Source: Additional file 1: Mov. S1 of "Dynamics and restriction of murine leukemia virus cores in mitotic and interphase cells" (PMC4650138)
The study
The authors infect cultured cells with fluorescently labeled murine leukemia virus (MLV) and use live imaging to compare early infection in interphase and mitotic cells.

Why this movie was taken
It is part of the description of virus particles in interphase cells. Unsynchronized U/R/EMTB-mCherry cells (human U2OS osteosarcoma cells expressing the MLV receptor and a microtubule marker) were infected and imaged 75 min after infection, without a mitosis-arresting drug. Green: viral cores (GFP-p12). Red (pseudocolor): DiD, a lipophilic dye put into the virus membrane before infection. Blue (pseudocolor): microtubules (EMTB-mCherry). Overlapping green and red looks yellow; overlap with blue can look cyan, magenta or white. Only about a third of the virions carry detectable DiD in live imaging, so a green-only particle may never have been labeled or may have lost its membrane. Single panel, spinning-disc confocal, single optical slice. About 0.4 frames per second; the printed clock runs 00:00 to 03:50 (apparently min:s). Scale bar 10 µm.

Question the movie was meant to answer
Where are the green-only and the green-plus-red particles relative to the cell and its microtubules, and how, if at all, does each kind move?

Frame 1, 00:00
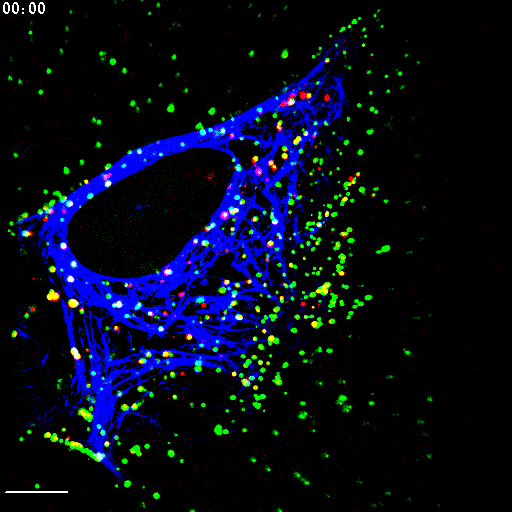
The system is an early MLV infection of a U2OS cell in interphase. A virion binds its receptor, its membrane fuses at the surface or after endocytosis, and the core (GFP-p12) is released to reverse-transcribe its RNA in the cytoplasm. From other work, MLV cores cannot cross an intact nuclear envelope; they wait for mitosis, when p12 tethers them to chromosomes. Microtubules are the likely tracks to the cell centre, since endosomes, and possibly bare cores, can ride dynein along them. The movie asks which particles move: those still associated with viral membrane (DiD) or those without it.

At 75 min, the cell is clearly in interphase: its microtubules cage a large oval nucleus and run as bundles into the extensions, with no spindle. Cores crowd the cytoplasm and reach the nuclear rim, but the nuclear interior is essentially empty of them, as expected for an intact envelope. Many core-plus-DiD particles lie among the microtubules, probably in endosomes, while core-only particles dominate beyond the dense array, at the cell margin and on the surrounding substrate. Those outside the cell have probably not entered, so missing DiD there suggests unlabelled virions rather than fusion. DiD-only spots may be dye-bearing membrane without a detectable core. Overlap in one still cannot prove microtubule attachment; motion must test that.

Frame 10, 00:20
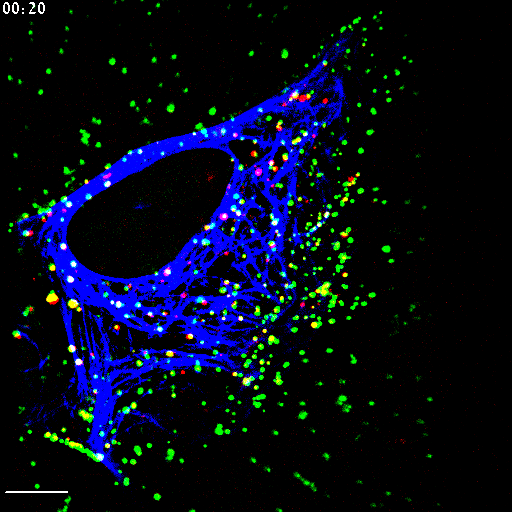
Membrane-associated virus is moving along microtubules in short runs, probably as endosomal cargo. On the bundle running from the nucleus into the lower extension, two core-plus-DiD particles start side by side and separate slightly. The inner one slides about 1 µm outward to meet its neighbour again by about 13 s, then moves back about 1.6 µm toward the nucleus, while the outer one creeps outward, leaving them roughly 2.4 µm apart. This back-and-forth along the fibres fits opposing dynein and kinesin pulls better than steady inward transport, though the particles' identities could swap when they meet. GFP-p12 and DiD stay with both, so neither shows visible core release; brief separations of the two signals probably reflect movement between channel exposures.

Most bright particles, with or without DiD, barely move, including those at the nuclear rim, so lying on a microtubule does not mean being transported. A second, dimmer set of core-only spots flickers in and out over the lower extension and the thin margins beside it, changing place from frame to frame. These spots are several times denser there than over bare glass, where virions sit fixed, so most are probably virus moving in or on the thin cell, crossing the optical slice. The nuclear interior still contains no clear core.

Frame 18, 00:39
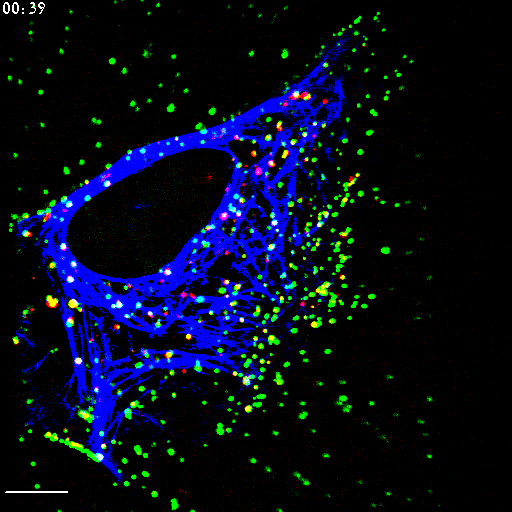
One membrane-associated virus now makes a long run toward the nucleus, probably as endosomal cargo with dynein ahead of kinesin. On the bundle to the lower extension, the inner of the two core-plus-DiD particles pauses for about 5 s, then travels roughly 4 µm inward, fastest early at about 0.4 µm/s and slower later. Its neighbour stays put, so transport depends on each particle's motors, not on the bundle shifting. They do not meet, so identities are secure. DiD leads the core slightly during the fast phase, then they overlap again, which fits a delay between channel exposures rather than core release. A large, bright core-plus-DiD body at the cell edge beside the nucleus meanwhile shifts about 0.7 µm the other way, toward the extension, so neighbouring cargoes are not pulled in step.

Most other bright particles, including core-only ones along microtubules, stay nearly still. Over the thin region beside the extension, dim core-only spots wander irregularly by a micrometre or more between frames, without following the few microtubules there, which looks like undirected motion. A string of virions beside the extension, perhaps on a thin membrane protrusion, shows no net movement toward the cell. The nuclear interior remains clear of cores.

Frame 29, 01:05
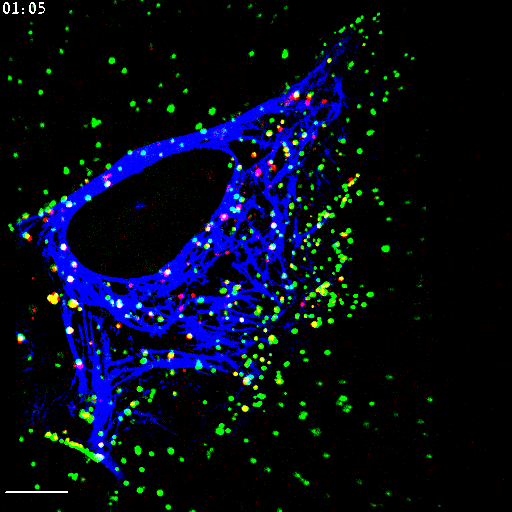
The virus that ran toward the nucleus has lost its inward drive. Along the lower-extension bundle, this core-plus-DiD particle slips back outward by roughly 1.3 µm, mostly in the first 10-15 s, then nearly stops. At about 0.1 µm/s, this is much slower than the inward run, so its endosome is probably held by balanced dynein and kinesin, weakly engaged motors or a tether. Inward transport here is therefore intermittent.

Its outer neighbour hardly moves, but by 01:05 DiD lies slightly outward of its core. That could mean outward motion between channel exposures or a DiD-only spot passing by; one offset does not establish core release. The large core-plus-DiD body at the cell edge beside the nucleus creeps back about 0.5 µm toward its starting place.

Most bright core-only particles at the cell margin and along microtubules stay nearly fixed, as does the string of virions beside the extension. Dim core-only spots keep appearing and vanishing over the extension and its thin margins, far more often than over bare glass, so they are probably mobile virus in or on the cell crossing the slice. The nucleus still contains no clear core.

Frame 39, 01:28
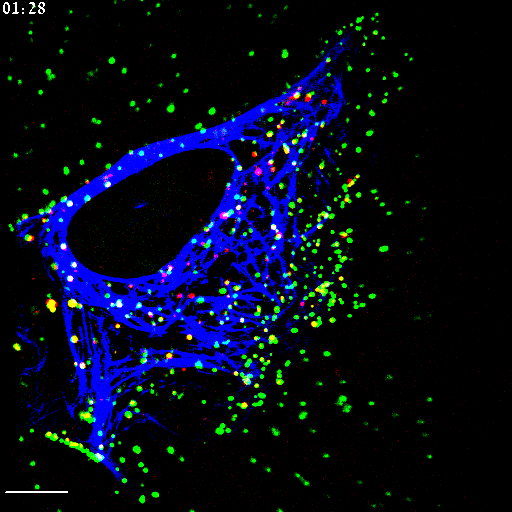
Outward transport now predominates around the lower-extension bundle, probably because kinesin is winning over dynein on these virus-carrying endosomes. The inner core-plus-DiD particle steps about 1.4 µm away from the nucleus within the first 5 s, most of it at roughly 0.5 µm/s, then nearly stops at the bundle's edge. That is as fast as its inward run, so the tether or weakly engaged motors I proposed at 01:05 look less likely than switching between active motors and pauses.

Its outer neighbour shifts about 0.7 µm outward in the same seconds, and its core and DiD overlap again. The earlier offset was therefore probably motion between exposures, not core release. A few seconds later the large body at the cell edge also moves about 1 µm toward the extension. Some shared movement could contribute, but the unequal steps and a bundle-side neighbour that stays put argue against it as the sole cause.

In the array between the nucleus and the far margin, another core-plus-DiD particle jumps about 2 µm along the microtubules in roughly 5 s around 01:23, DiD again leading. Near the cell's sparse margin beside the extension, two more DiD-positive particles shift by 1-1.5 µm, by an uncertain mechanism. Most bright core-only particles stay put, and the nucleus contains no clear core.

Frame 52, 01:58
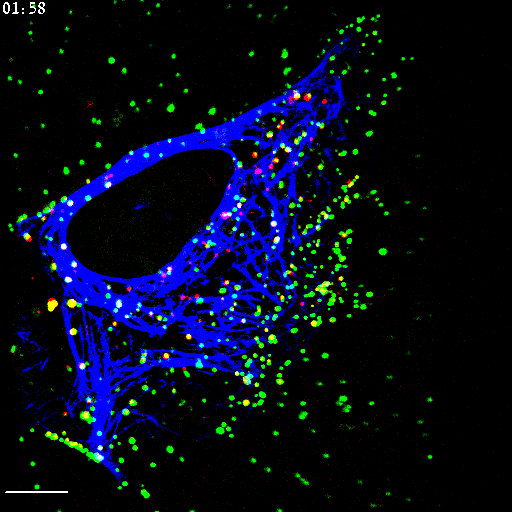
The virus that had been carried outward now reverses and is hauled back toward the nucleus, probably because dynein regains the lead on its endosome. On the lower-extension bundle, the inner core-plus-DiD particle pauses until about 01:40, takes one abrupt inward step of nearly 2 µm around 01:42, then recoils about 0.5 µm within 5 s and stays there. The net gain of about 1.5 µm regains what it lost at 01:28, so the outward predominance was brief; stalls separated by short runs in either direction fit better.

During the step, DiD is already at the new position while GFP-p12 remains at the old one, and they overlap again by 01:44. Lasting core release would not restore that overlap, so the particle probably moved between channel exposures. If so, it covered most of the distance within about one frame, at roughly 0.7 µm/s or faster.

Its outer neighbour stays still, ruling out bundle sliding. The large body at the cell edge holds the position it reached at 01:28. Some core-only particles beside the extension tip drift 1-2 µm off the microtubules, probably passively, but most bright ones stay put, while dim ones still come and go over the thin margins. The nucleus contains no clear core.

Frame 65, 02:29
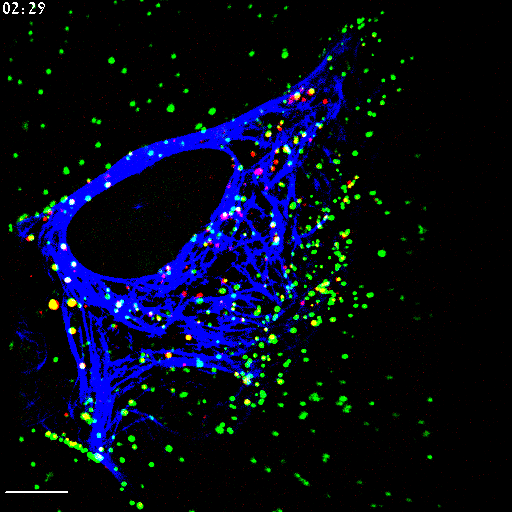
The virus that has been shuttling along the lower-extension bundle is now parked. Its endosome is probably tethered or held by balanced motors, because the core-plus-DiD particle stays within about 0.4 µm of its place for 31 s, its longest clear stall so far. The neighbour makes only a 0.5 µm inward excursion, gone by 02:15. GFP-p12 and DiD remain together in both, so neither has visibly shed its membrane. The 01:42 inward step therefore did not begin a sustained run.

Elsewhere, a core-plus-DiD particle on the transverse bundle makes one step of about 0.5 µm around 02:10, then stops, so brief steps with long pauses are not confined to the lower extension. Beside the extension, a dim core-only spot appears at successive points along a thin microtubule from about 02:22, apparently moving some 2.5 µm outward in 7 s. If it is one particle, virus without detectable DiD can also make a directed run.

Bright core-only particles among the microtubules mostly hold position. Beyond the extension tip, a pair shifts about 2 µm away from the cell, repeatedly parting and rejoining, probably drifting passively. Meanwhile, faint microtubules at the thin margins bend and change shape, but the main cage holds, and the nucleus contains no clear core.

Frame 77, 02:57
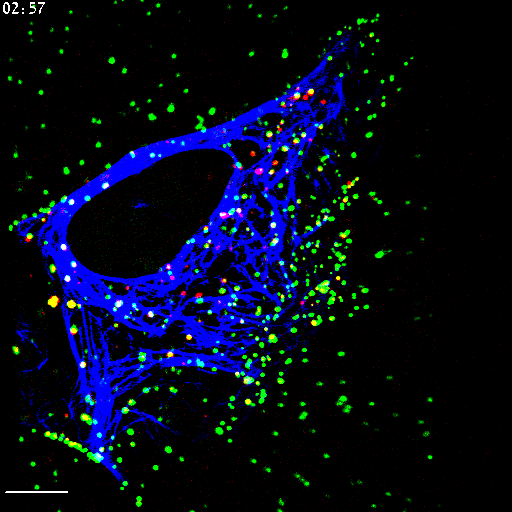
A core-only particle now makes a directed run through the microtubule array, showing that such runs are not limited to virus with a clear DiD signal. Starting above the transverse bundle at about 02:43, it travels roughly 3.5 µm in 12 s, at about 0.3 µm/s, past a core-plus-DiD particle that stays still. No DiD is seen with it for most of the run; a faint DiD speck just ahead of it at the end leaves open a weakly labelled virion. It may be an unlabelled virion in an endosome or a core freed into the cytoplasm, probably moved by a motor.

The virus that earlier shuttled along the lower-extension bundle remains stalled. The inner core-plus-DiD particle and its outer neighbour each shift by no more than about 0.3 µm in 28 s. The inner one has made no clear run since 01:42, so its stalls can last over a minute and far outweigh its brief runs. GFP-p12 and DiD still coincide in both, giving no sign of core release.

At the thin margin left of this bundle, a core-plus-DiD particle becomes distinct by 02:43 and stays near sparse microtubules. It probably entered the optical slice, so I cannot call this microtubule transport. Most bright core-only particles hold position, and the nucleus shows no clear core.

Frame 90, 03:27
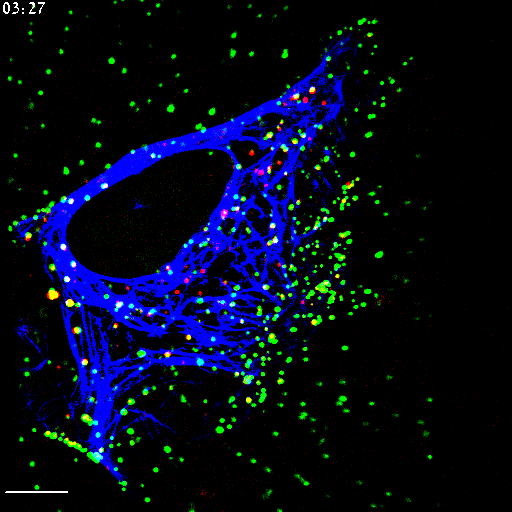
A large virus-carrying body beside the nucleus moves late in this interval, probably as an endosome holding several virions and pulled by a motor that engages after a long pause. Bright for both GFP-p12 and DiD, it lies at the cell margin just outside the dense bundle and stays put until about 03:20. It then shifts roughly 1.2 µm along the nuclear side in 7 s, with DiD leading and GFP-p12 following, which fits motion between exposures better than core release. The step takes it back to about where it lay at the start, so this body wanders to and fro rather than travelling. Its bundle-side neighbour barely moves, so the cell edge as a whole is not shifting, although local membrane motion could contribute.

The two lower-extension particles only creep or wobble by about 0.5 µm, extending their stall. The margin particle noted at 02:43 vanishes after 03:11, supporting drift through the slice.

Most bright core-only particles stay fixed. From about 03:08 one leaves the microtubules at the upper nuclear rim and slides along the rim, up to about 1 µm inside the microtubule-free oval. Without an envelope marker it cannot be placed inside the nucleus rather than above or below it; the nuclear interior remains otherwise clear.

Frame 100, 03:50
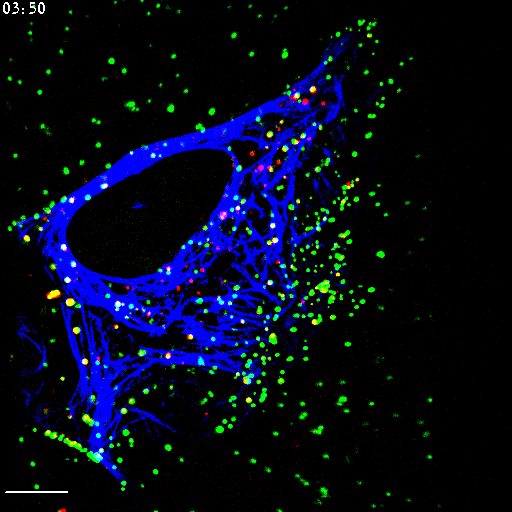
The large virus-carrying body beside the nucleus does not continue its run. From about 03:36 it stretches again into an elongated, roughly two-lobed form, up to about 2.4 µm long by 03:50. It was also lobed for much of the first half of the movie and rounder in between, so this is probably a cluster of several virions, in one endosome or a few attached ones, that turns or deforms rather than a body beginning to divide. DiD brightens one edge, but it still largely overlaps GFP-p12, so this is not evidence of core release.

The two lower-extension particles remain stalled. The core-only particle at the upper nuclear rim moves back onto the microtubule bundle at about 03:36, shifts 1-2 µm within it and fades by 03:50. It was therefore probably cytoplasmic, passing over or under the nuclear edge, and gives no evidence of nuclear entry. The interior stays clear, as expected for an intact envelope.

Over nearly four minutes, the best-followed microtubule runs came from a few DiD-positive particles, brief and bidirectional between long stalls. Most bright core-only particles stayed put, but dim ones wandered over the thin parts of the cell and a few made short directed runs among the microtubules. Because many virions lack detectable DiD, the movie cannot establish which of them are uncoated cores.

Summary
This interphase U2OS cell holds most bright MLV particles in place and moves some of them in brief runs along microtubules. From other work, entering virions fuse with cell membranes, and their cores cannot cross an intact nuclear envelope, so they wait for mitosis to reach the chromosomes [PMC3531515]. Here microtubules cage an oval nucleus throughout, and its interior shows no convincing core; one core skirts the upper nuclear rim from 03:08 and returns to the microtubules by 03:36.

On the lower-extension bundle, two core-plus-DiD particles separate by 00:20. The inner one runs about 4 µm toward the nucleus by 00:39, slips outward by 01:05, steps outward again by 01:28 and jumps inward around 01:42. It then stays nearly stalled to 03:50, a net gain of about 3 µm. Competing dynein and kinesin on an endosome probably explain these reversals. A large core-plus-DiD body at the cell edge wanders about 1 µm either way and ends near where it began. Dim core-only spots come and go over the thin parts of the cell.

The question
Partly answered. Roughly half of the cores among the microtubules carry DiD, but fewer than a tenth of those well away from them. Core-only particles also lie among the microtubules and at the nuclear rim, and dominate the surroundings (00:00). Virions on bare glass stay fixed, while those on the cell's far margin creep by about half a micrometre. The clearest long-followed runs belong to DiD-positive particles: 00:20–00:39 inward, 01:05–01:28 outward, around 01:42 inward, and one of about 2 µm in the array near 01:23. These runs are brief, bidirectional and rare. Core-only particles show two behaviours: bright ones mostly stay fixed, while dim ones wander irregularly over the thin margins and a few make straight runs, such as 3.5 µm in 12 s from 02:43. Undirected and directed motion of cores in interphase cells is also known from later infection [PMC3531515]. The movie cannot identify uncoated cores, because most virions lack detectable DiD, and a single slice cannot establish microtubule attachment or place every particle inside the cell.

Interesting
1. A string of virions beside the lower-extension tip keeps its place from 00:00 to 03:50. They may be bound along a retraction fibre or filopodium without being carried toward the cell. I am confident of the immobility, but the fibre is a guess. A membrane or actin marker and receptor blocking would test it.

2. The large core-plus-DiD body changes which edge is richest in DiD and switches between lobed (00:39, 01:58, 03:50) and rounder (02:57) forms. Several virions may share one endosome, or endosomes may be clustered. In this study's companion movies, core-plus-DiD particles overlap transferrin, and large marked endosomes stay more confined than small ones, which fits. Confidence is moderate for multiple virions and low for a shared compartment. Rab5 or Rab7 markers and correlative electron microscopy could decide.

3. Dim core-only spots are about five times denser over the lower extension and its thin margins than over bare glass. They could be freed cores diffusing in the cytoplasm, unlabelled virions in small vesicles, or virions rolling on the surface. The enrichment is clear, but the identity is unknown. Fusion-defective envelope virus, faster imaging and a surface-virus stain would separate these.

4. A few DiD-only spots persist in the upper extension from 00:00 to 03:50. They could be membrane left after fusion, or virions with undetectable GFP-p12. Their presence is clear, but their origin is unknown. Compare fusion-defective envelope virus, and count DiD-only virions on bare glass.

